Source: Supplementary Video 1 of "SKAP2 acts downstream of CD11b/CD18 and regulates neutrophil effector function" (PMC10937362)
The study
The authors use NB4 cells, a human promyelocytic leukaemia line differentiated into neutrophil-like cells with all-trans retinoic acid, knock out genes with CRISPR-Cas9, and test adhesion, phagocytosis, oxidant production and antibody-dependent killing of tumour cells, functions linked to the integrin CD11b/CD18.

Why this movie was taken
It looks at contact between neutrophils and tumour cells, and at trogocytosis, the uptake of pieces of target-cell membrane by neutrophils. Wild-type NB4 neutrophils (green, calcein dye) and SKAP2 knockout NB4 neutrophils (red, calcein red-orange dye) share one field with A431 human skin carcinoma cells (purple/magenta, membrane dye DiD) coated with the anti-EGFR antibody cetuximab. Live confocal imaging, one panel, one frame every 45 s, 201 frames. The printed clock runs from 00:00 to about 150 min (the last label is hard to read; the legend says 2 hours in total). Scale bar 12 µm.

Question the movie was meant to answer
How do wild-type and SKAP2 knockout neutrophils interact with antibody-coated tumour cells, and does either type take up tumour-cell membrane?

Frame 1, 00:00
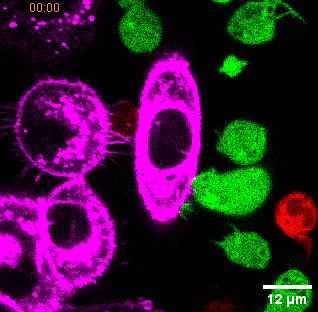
Neutrophils are meeting antibody-coated tumour cells here. A431 cells carry very high levels of EGFR, so cetuximab should cover their surface with exposed Fc tails. From other work, neutrophil Fcγ receptors bind these tails and signal through Syk, and CD11b/CD18 then switches to its adhesive state, tightening the contact so the neutrophil can pull off and swallow bits of target membrane. SKAP2 helps link receptor signals to integrin activation and actin, so knockout cells might touch targets but hold or bite them poorly. Calcein fills the cytoplasm of living neutrophils, while DiD marks tumour membranes, so DiD inside a neutrophil would report uptake.

Contact has already begun. One wild-type neutrophil presses a broad protrusion against the flank of the elongated tumour cell, where calcein and DiD overlap; this could be early membrane pulling or simply two surfaces within one optical section. Other wild-type cells extend short pseudopods but remain free. One knockout cell lies apart, rounded with a trailing tail, and another, faint and probably mostly out of focus, sits between two tumour cells among their thin membrane fibres. The tumour cells look intact, with continuous outlines and DiD-poor nuclei, and no neutrophil yet holds clear internal DiD.

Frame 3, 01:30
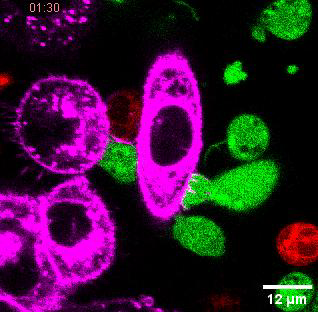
The attached wild-type neutrophil is now pulling on its target. Its contact front has spread into a flared foot, joined to the cell body by a narrow waist, and DiD lines the foot's edge and runs into it as short strands. This supports membrane pulling over simple overlap, probably by actin-driven pushing at the foot and myosin contraction behind it, with Fcγ receptors and CD11b/CD18 holding the grip. Strands still joined to the tumour cell would be tethers or folds, so completed uptake is not shown; a small DiD-positive speck in the cell body at 00:45 is no longer evident.

A second wild-type neutrophil has crawled up to the tumour cell's tip. A third has squeezed between the two tumour cells, below the knockout cell, and a DiD line now separates them, probably tumour fibres gathered together. That knockout cell fills more of the gap, touching both targets without clear internal DiD. The free knockout cell has lost its tail and rounded up.

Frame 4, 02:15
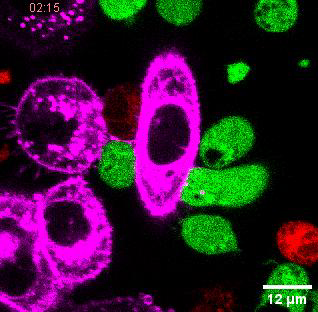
The attached wild-type neutrophil has moved from pulling to what looks like its first bite. Its cell body has flowed forward into the foot, erasing the waist, so actomyosin contraction probably drew the rear in while the front stayed anchored. The DiD strands are gone, leaving a thin, broken line at the contact and one compact DiD spot about 4 µm inside, surrounded by calcein and beside a small dark vacuole. This is the best sign of uptake so far, though one optical section cannot exclude a tether cut crosswise or a fold of the cell surface.

The wild-type neighbour above had sent a thin, curved process toward the tumour flank; its body has now followed and touches the target. A calcein-free, DiD-free space near the contact may be medium enclosed by that ruffle, as in macropinocytosis. The wild-type cell at the tumour tip has backed off slightly, so touching alone does not secure adhesion. The wedged knockout cell still touches both targets, without clear DiD inside.

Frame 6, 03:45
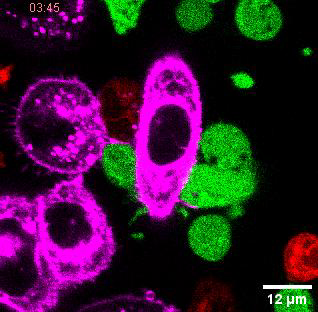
The attached wild-type neutrophil keeps its grip and is again drawing out target membrane. Its body has shortened and broadened, and a DiD line about 5 µm long now curves from the tumour cell along its lower edge, probably a tether or sheet stretched by the actin-driven front. The earlier internal spot was gone at 03:00, and only faint DiD beside a small vacuole is visible now, so the first bite is unconfirmed: cargo may have left the optical section, or the spot was a folded tether.

The upper wild-type neighbour is packed against this cell, and the calcein-free space between them has shrunk, so it may be medium trapped between cells rather than a macropinosome. The neutrophil near the tumour tip has rounded up, still detached, while the wedged wild-type cell slides along the flank. Calcein-filled slivers around the tip are probably thin neutrophil processes cut by the section.

The wedged knockout cell remains in contact; a DiD dot at its edge could be a tumour fibre.

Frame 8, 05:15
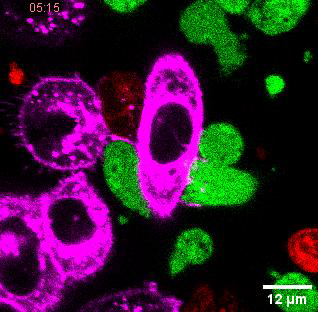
The attached wild-type neutrophil is working a wider stretch of tumour membrane. Its front now interlocks with the target: DiD points and short strands reach into the calcein from 04:30 on, the lower tether persists, and a DiD spot lies about 3-4 µm inside at 05:15. Actin-rich protrusions gripping cetuximab-coated membrane at several sites would explain this, but cut tethers could too, so uptake remains unproven.

The upper neighbour has rounded up yet still touches the target. The cleft between the two neutrophils opened outward, favouring trapped medium over a macropinosome.

The wedged wild-type cell has lengthened from about 14 to 20 µm along the flank, reaching where calcein-filled slivers lay, so some were probably its leading processes. The neutrophil beneath the tip has repolarised and crawled past without attaching.

The knockout cell keeps its contact. A DiD dot now overlaps its interior, about 5 µm from its edge, possibly uptake, though a fibre crossing this faint cell would look alike.

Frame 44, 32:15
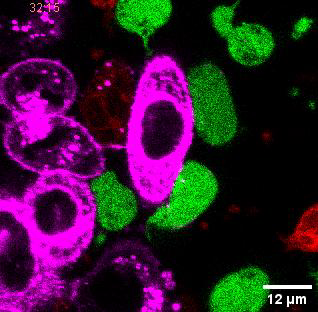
Half an hour in, wild-type neutrophils have taken turns on the central tumour cell, which survives with a continuous outline and intact nuclear region. Of the original pair only the lower one has held on, now curving around the tapered end. The upper one pulled away at about 09:45, trailing a thin process, and at 12:45-13:30 a DiD strand about 6 µm long still projected from the flank it had left. It probably drew tumour membrane into a tether that stayed on the target. A dimmer wild-type cell, which docked from above at 07:30, has taken its place and spread to about 22 µm, as adhesion strengthened by CD11b/CD18 would allow. DiD points at both contacts come and go within minutes, fitting repeated nibbling or tethers without proving uptake. Another wild-type cell touched the opposite tip, detached, then extended a thin process back, and the wedged one now contacts other tumour cells.

The knockout cell still holds its place and carries DiD puncta up to about 4 µm inside its outline and 7-9 µm from the central target, some persisting for minutes. This strengthens the case for uptake, so SKAP2 loss has not abolished contact, although overlying tumour fragments remain possible.

The rounded tumour cell beside it has divided: a furrow was clear at 18:45 and the daughters stood apart at 21:45 before pressing together again. Its earlier fibres were probably mitotic retraction fibres, and division finished with neutrophils touching it or close by.

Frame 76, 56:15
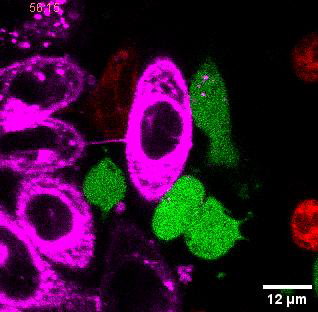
Nearly an hour in, wild-type neutrophils still hold the central tumour cell, and evidence for uptake is growing in both genotypes. The upper one keeps showing DiD points and now carries a cluster about 3-5 µm from the contact, consistent with bitten-off membrane moving inward, though tethers cut crosswise remain possible. Between 55:30 and 56:15 its rear narrowed into a tail, probably by myosin contraction, lengthening it from about 21 to 29 µm while its front stayed attached. The lower one briefly pushed a pseudopod around the tumour tip and withdrew it. A third wild-type cell has docked onto that neutrophil rather than the target.

The wedged knockout cell keeps its contact and, from 32:15 to 53:00, held a DiD spot 3-6 µm inside its outline in almost every frame, usually 5-7 µm from the central target. A spot this lasting is a better case for held membrane than a passing tether, although something lying on the cell would look alike; the spot is less regular now. A second, brighter knockout cell crawled to the opposite tip from 38:15, touched it repeatedly, and at 46:30-50:15 squeezed between tip and upper neutrophil before leaving by 51:45 without clear internal DiD. So SKAP2-deficient cells can also make short contacts and let go.

The paired tumour cells have drawn away, stretching a DiD fibre from about 6 to 10 µm. The central target's outline remains intact.

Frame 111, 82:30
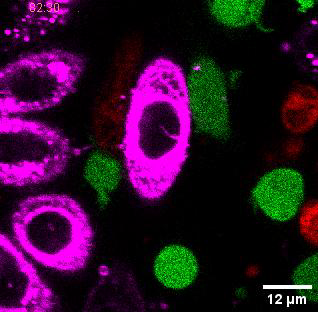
Wild-type neutrophils have now let go of the target, and they carried DiD away with them. The upper one peeled off from about 60:00 and by 64:30 sat about 9 µm clear, with DiD spots 15-20 µm from the tumour cell; tethers cut at the contact cannot easily explain spots so far off. At 66:45 it threw out branched pseudopods and docked again, so Fc-receptor and integrin grip can be released and remade. It is still attached. A DiD spot stayed near its free edge from 78:00, about 9 µm from the contact and now fading.

The pair at the tapered tip left at about 64:30-66:00. One of them already held DiD spots about 10 µm from the target as it left, and spots well inside its outline persisted to 74:15, about 20 µm away. This is strong evidence for acquired membrane, although it then also touched DiD-positive vesicles by another tumour cell. Both cells now lie free and rounded, and the target is intact, so release did not require killing.

A bright knockout cell slipped in at 63:00, briefly touched the vacated flank and moved off. The wedged knockout cell has lengthened along the opposite flank, with DiD dots now more often at its margin, so SKAP2 loss does not prevent prolonged contact here.

A DiD-ringed vesicle about 3 µm wide has moved along the fibre between the tumour cells since 60:00 and later looked smaller. It resembles a migrasome, the vesicle that swells on retraction fibres in other cells (PMC11473597), though this is a guess.

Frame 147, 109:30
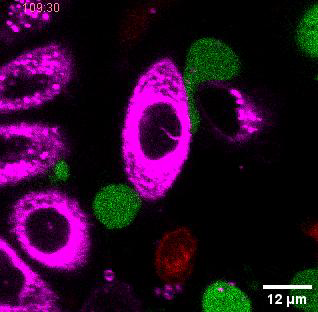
The upper wild-type neutrophil is now holding on with a narrow foot while its body rounds up. A weakly DiD-labelled cell, probably another A431 cell with endosomes beside its nucleus, has moved in against it. Between 104:15 and 109:30 the foot thinned and reached a few µm further along the cleft, as continued Fc-receptor and integrin grip would allow. DiD spots recur at its free edge, and a wild-type cell away from intact targets carries one or two in most of these frames, strengthening the case for acquired membrane, internal or surface-bound. At 99:00-99:45 another wild-type cell spread into the gap beside the target's opposite flank and moved on.

The wedged knockout cell has let go after more than an hour and a half of contact. It slid off the flank at about 92:00, touched the tip again, and since about 102:00 has mostly lain 2-7 µm beyond it. One to three DiD spots, typically 2-5 µm inside its outline, were present in nearly every frame through and after this release. Spots that leave with the cell are unlikely to be tumour fibres lying over it, so SKAP2 loss has probably not prevented membrane acquisition here; surface-bound debris remains possible. Another knockout cell crawls past and now touches DiD-positive vesicles. A rounded wild-type cell rests at the tapered tip; the target remains intact.

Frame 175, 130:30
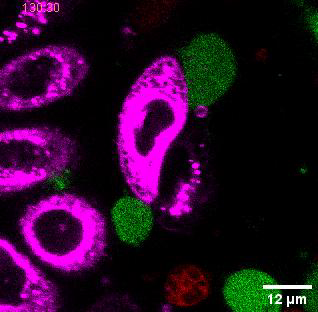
The central tumour cell is being bent by its weakly DiD-labelled neighbour rather than visibly damaged by neutrophils. That neighbour has moved down the cleft towards the tapered tip, and since about 114:00 the flank beside it has turned concave, while the nuclear region narrowed from about 9 to 6 µm and lost about a third of its area in this section. Crowding and cell spreading probably deform the cytoskeleton and nucleus together. The continuous DiD outline argues against gross rupture.

The upper wild-type neutrophil has withdrawn its narrow foot, perhaps displaced by the neighbour, but its rounded body still presses along the flank. At 119:15-123:45 DiD specks lay up to about 3 µm inside it and 5-9 µm from the target, as acquired membrane would, although the neighbour's own vesicles were close. A DiD-ringed vesicle about 3 µm wide, first seen where the neighbour's trailing end met the neutrophil, stays at its base without being engulfed, a reminder that some DiD spots are extracellular. The wild-type cell at the tip keeps its contact and briefly put out a short process.

The knockout cell beyond the opposite tip kept interior DiD spots until about 114:00; since then it has been faint, with clusters that come and go along its margin, so this stretch neither adds to nor removes the earlier evidence. Another knockout cell has rounded up, with calcein-poor spaces that could be vacuoles or nuclear lobes.

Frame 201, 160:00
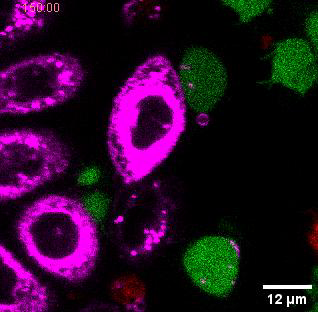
By 150 min on the printed clock, the central tumour cell has largely recovered from being bent. Its weakly DiD-labelled neighbour has moved beyond the tapered tip; the concave flank has straightened and the nuclear region has widened from about 6 to 8 µm, short of the 9 µm it had before, in a cell now about 29 rather than 35 µm long. This supports mostly reversible squeezing by crowding over neutrophil damage. The DiD strand that has protruded into the nuclear region since the start is visible again after fading during the squeeze, so it is probably a stable fold or tubular invagination of the nuclear envelope and not left by compression.

The upper wild-type neutrophil still grips the flank, with shifting DiD specks up to about 5 µm from the contact. At 135:00-141:45 it spread over the ringed vesicle at its base, which dimmed and broke into specks in this section, yet a similar ring was back at 142:30 and remains outside it. A free wild-type cell has carried a DiD crescent on one margin on and off since 142:30, plus separate spots inside, suggesting membrane held partly on the surface. A bright wild-type cell visited the tapered tip at 135:45-136:30.

The lower knockout cell was met by a DiD-ringed vesicle at 144:00; from 144:45 a DiD spot or ring has lain about 2 µm inside its outline while another vesicle stays at its edge. This may be uptake, or a vesicle lying on top. Both genotypes contacted targets and both carry DiD that is hard to explain by contact alone; too few knockout cells were followed to compare rates. No tumour-cell lysis was seen here.

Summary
Cetuximab marks the EGFR-rich tumour cells. From other work, neutrophil FcγRIIa reads the antibody (PMC6363688), cetuximab on A431 cells switches CD11b/CD18 to its active state (PMC10742634), and actomyosin presumably pulls on the gripped membrane. Wild-type neutrophils were in contact from 00:00, and by 01:30 one was drawing DiD-labelled strands from the central tumour cell. Its neighbour pulled away at about 09:45 and left a DiD tether about 6 µm long on the target at 12:45-13:30; a new, dimmer wild-type cell took over the upper flank. DiD points then came and went at the contacts, as expected for repeated nibbling or tethers. Grip was long but reversible: the lower wild-type cell and its companion left at about 64-66 min, while the upper one came off at about 60 min, sat up to 9 µm away and docked again at 66:45. A knockout cell wedged against the opposite flank from the first minutes slid off at about 92 min; a second knockout cell visited the tip until about 50 min. One neighbouring tumour cell divided at about 18-22 min. A weakly labelled cell, probably another tumour cell, swept down the central target from about 114 min, bending it largely reversibly. That target kept a continuous outline to the end, 150 min; no lysis was seen.

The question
The movie answers partly. Both genotypes touch antibody-coated tumour cells, and a knockout cell sustains contact for about an hour and a half, so SKAP2 is not essential for contact here. Wild-type cells pull on membrane (01:30, 03:45, 12:45) and very probably acquire it: two carried DiD spots 10-20 µm from the target after letting go at 60-74 min. Away from the central target, DiD spots inside wild-type outlines were found in none of 88 cell views before 33 min and in 14 of 73 between 33 and 75 min. The long-attached knockout cell also probably acquires membrane: it held a spot inside its outline in 30 of 33 frames from 32 to 56 min, and in 30 of 33 from about 88 to 112 min, a stretch spanning its release. Internalisation is unproven for both, since one optical section and a transferable dye leave surface binding possible. Too few, often faint, knockout cells were followed to compare rates, and without an antibody-free control the movie cannot show antibody dependence.

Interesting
1. A free wild-type neutrophil carries a DiD crescent along one margin at 142:30-146:15 and again in the last frame, with separate spots inside. Some acquired membrane may be displayed on its surface and swept into a cap rather than swallowed. Confidence is low to moderate, since adhering debris would look alike. Labelling tumour EGFR and cetuximab, then quenching surface signal during z-stack imaging, would separate the two.

2. The tumour nucleus narrows from about 9 to 6 µm by 130:30 and widens to about 8 µm by the end, so crowding can deform it largely reversibly. I am fairly confident of the shape change, less of its cause. The DiD strand in the nuclear region is present from the first frame, so it is not a residue of the squeeze; it may be a nuclear-envelope invagination, as in the nucleoplasmic reticulum (PMC9243388). Lamin and nuclear-rupture reporters, with neutrophil-free controls, would test this.

3. DiD-ringed vesicles about 3 µm wide move along a fibre between tumour cells (60-82 min) and lie beside neutrophils of both genotypes. One wild-type cell spread over such a vesicle at 135:00-141:45, yet a similar ring was outside it again at 142:30; another came to overlap a knockout cell from 144:45. They may be tumour blebs or migrasome-like vesicles with too little antibody or too few "eat-me" signals to be swallowed readily. Their presence is clear, their origin a guess. Staining for tetraspanins, cetuximab, phosphatidylserine and CD47, with and without neutrophils, would help.

